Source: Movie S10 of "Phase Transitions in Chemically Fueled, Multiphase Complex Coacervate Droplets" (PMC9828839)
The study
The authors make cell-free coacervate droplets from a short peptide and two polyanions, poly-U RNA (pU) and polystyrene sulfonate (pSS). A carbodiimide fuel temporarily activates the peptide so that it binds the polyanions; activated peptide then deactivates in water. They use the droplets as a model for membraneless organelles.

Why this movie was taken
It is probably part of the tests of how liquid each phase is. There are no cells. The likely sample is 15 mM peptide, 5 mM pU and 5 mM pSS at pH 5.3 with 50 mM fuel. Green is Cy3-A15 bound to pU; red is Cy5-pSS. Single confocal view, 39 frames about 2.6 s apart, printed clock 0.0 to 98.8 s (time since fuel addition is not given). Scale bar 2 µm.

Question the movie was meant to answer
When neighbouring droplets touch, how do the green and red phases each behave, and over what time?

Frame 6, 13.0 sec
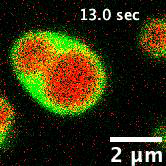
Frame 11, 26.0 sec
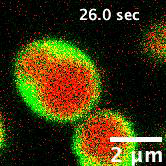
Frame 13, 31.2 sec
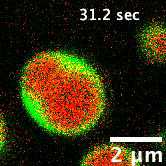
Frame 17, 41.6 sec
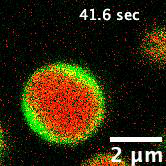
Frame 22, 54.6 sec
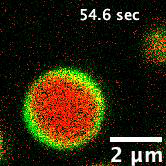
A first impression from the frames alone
Droplet caps, not only rims, appear to lose Cy3-A15 late, as if the pU shell is thinning around the whole core. Seen: early out-of-focus droplets carry strong Cy3-A15 along with Cy5-pSS, as expected when a slice grazes a shell cap. The diffuse droplet beside the merged one at 91.0 s shows almost only Cy5-pSS. The merged droplet's rim also becomes thinner and dimmer while its core stays bright. Loss at caps and rims together argues against a focus effect in one droplet. Inference: pU may leave before pSS as activated peptide runs down, because pSS probably binds the peptide more tightly; the shell would then dissolve first. The near-constant diameter does not exclude this, because losing about a third of a thin shell would shrink the diameter by only a few per cent, close to the measurement error. Cy3 bleaching, or A15 unbinding without pU loss, remains equally possible.

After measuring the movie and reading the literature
RNA shell label fades; cause not settled
In one merged two-layer droplet, the green label marking the outer RNA layer fades by about a third to two-fifths in its last 50 seconds while the red core stays equally bright, but the movie cannot tell RNA loss from bleaching of the dye.

The tests that would decide the cause could not be run: there is no once-exposed field, no supernatant measurement and no raw data. What follows establishes dimming in one droplet, not its cause.

Each droplet has a pSS core and a pU shell held together by short-lived activated peptide. The first reader thought the shell was thinning around every droplet late in the movie, at rims and caps alike.

In the merged droplet the rim does fade. Its green peak falls by about a quarter between frames 20-26 and 33-39, and the ring product by 44% from frame 20 to 39, while the red core keeps its brightness and radius. This is the only droplet whose focus could be checked. Thinning was not resolved: ring and red edge shrink together by about half a pixel, and a shell of 0.1-0.2 µm could thin unseen.

'All droplets' fails. Of four followed for at least ten frames, two clearly lose green relative to red, one is mixed and one has no steady fall. The mixed one, a newcomer at left, drops over its whole area, yet its centre stays at 0.23-0.25 from 83 to 99 s. The right-edge droplet already had a late-looking ratio at 0.0 s and moves with focus. One pair of equally red caps does differ twofold in green, 2.6 s against 91.0 s, but they are different droplets, and the late one is far from green-free.

Why does the merged droplet fade? Loss accelerates from 0.006 to 0.016 per second, unlike simple bleaching, and the probable pU-only movie shows no Cy3 fall under other settings. The pU phase needs about 2 mM activated peptide, whose level is falling. Against pU loss: green over the core falls in step, the dilute phase gains no specific green, and the event is under 5 min old, well before the shell loss at about 9 min. Pooled neck material is also still spreading out of plane. I put pU loss at 40%, bleaching at 35% and redistribution at 15%.

Fig 4c appears to show this event without comment on the fade. The paper already reports that pU leaves before pSS, by detachment and not smooth dissolution. Earlier pU-only work reads falling Cy3 as RNA release, while single-droplet tracking found stable pU droplet size from 2 to 10 min. What is left as new is a slow early fade of shell label in one droplet, cause open.

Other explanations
Cy3 photobleaching, about 35%. FOR: near-uniform dimming, little width change, core green falling in step. Newcomers are not clean unexposed controls: 2.6 s per frame would fit a 512-line sequential scan, so the 166-px movie is probably a crop (inference). AGAINST: accelerating loss in the merged droplet; stable Cy5; no Cy3 fall in s005, under other settings.
Redistribution out of the plane, about 15%. FOR: neck pU is still spreading; second-harmonic unevenness falls from about 0.5 to 0.3, and this acts only on the fused droplet. AGAINST: the loss is fastest late, when the droplet is nearly round.
Focus or droplet-to-droplet differences, about 7% for the rim, but the leading rival for the cap comparison: the right-edge droplet's ratio moves with focus.
A15 leaving pU without pU loss, about 3%: the authors' U15 control argues most A15 stays hybridised.

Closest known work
PMC9828839 (source, opened): nearest. Same droplets; pU shell lost before the pSS core, by detachment at about 9 min. Left as new: only an earlier gradual dimming of the shell label in one droplet, cause open.
PMC7560875 (opened, passages): pU/peptide droplets with Cy3-A15; average droplet intensity decays quickly in one fuel regime, read as RNA release. No pSS core or shell; sample replaced every 4-5 min.
PMC9400878 (opened, passages): single-phase pU droplets keep stable size from 2 to 10 min, then shrink with first-order kinetics; this speaks against early pU loss.
PMC8179374, PMC12232295 (abstracts only): multiphase coacervates, other chemistry.

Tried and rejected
Disc-plus-shell fit with free thickness: degenerate. Tight-threshold segmentation: lost the rim, replaced. Whole-object sums for frames 3-17: mask area shrank from about 5,000 to 3,500 px and red fell with it, so the later part is not used. First version of the final script failed. Newcomers as unexposed controls: rejected, prior exposure unknown. Caps of different droplets as a time series: rejected, spread and focus too large. Constant-rate bleaching as sole cause: disfavoured by the curve, not excluded.

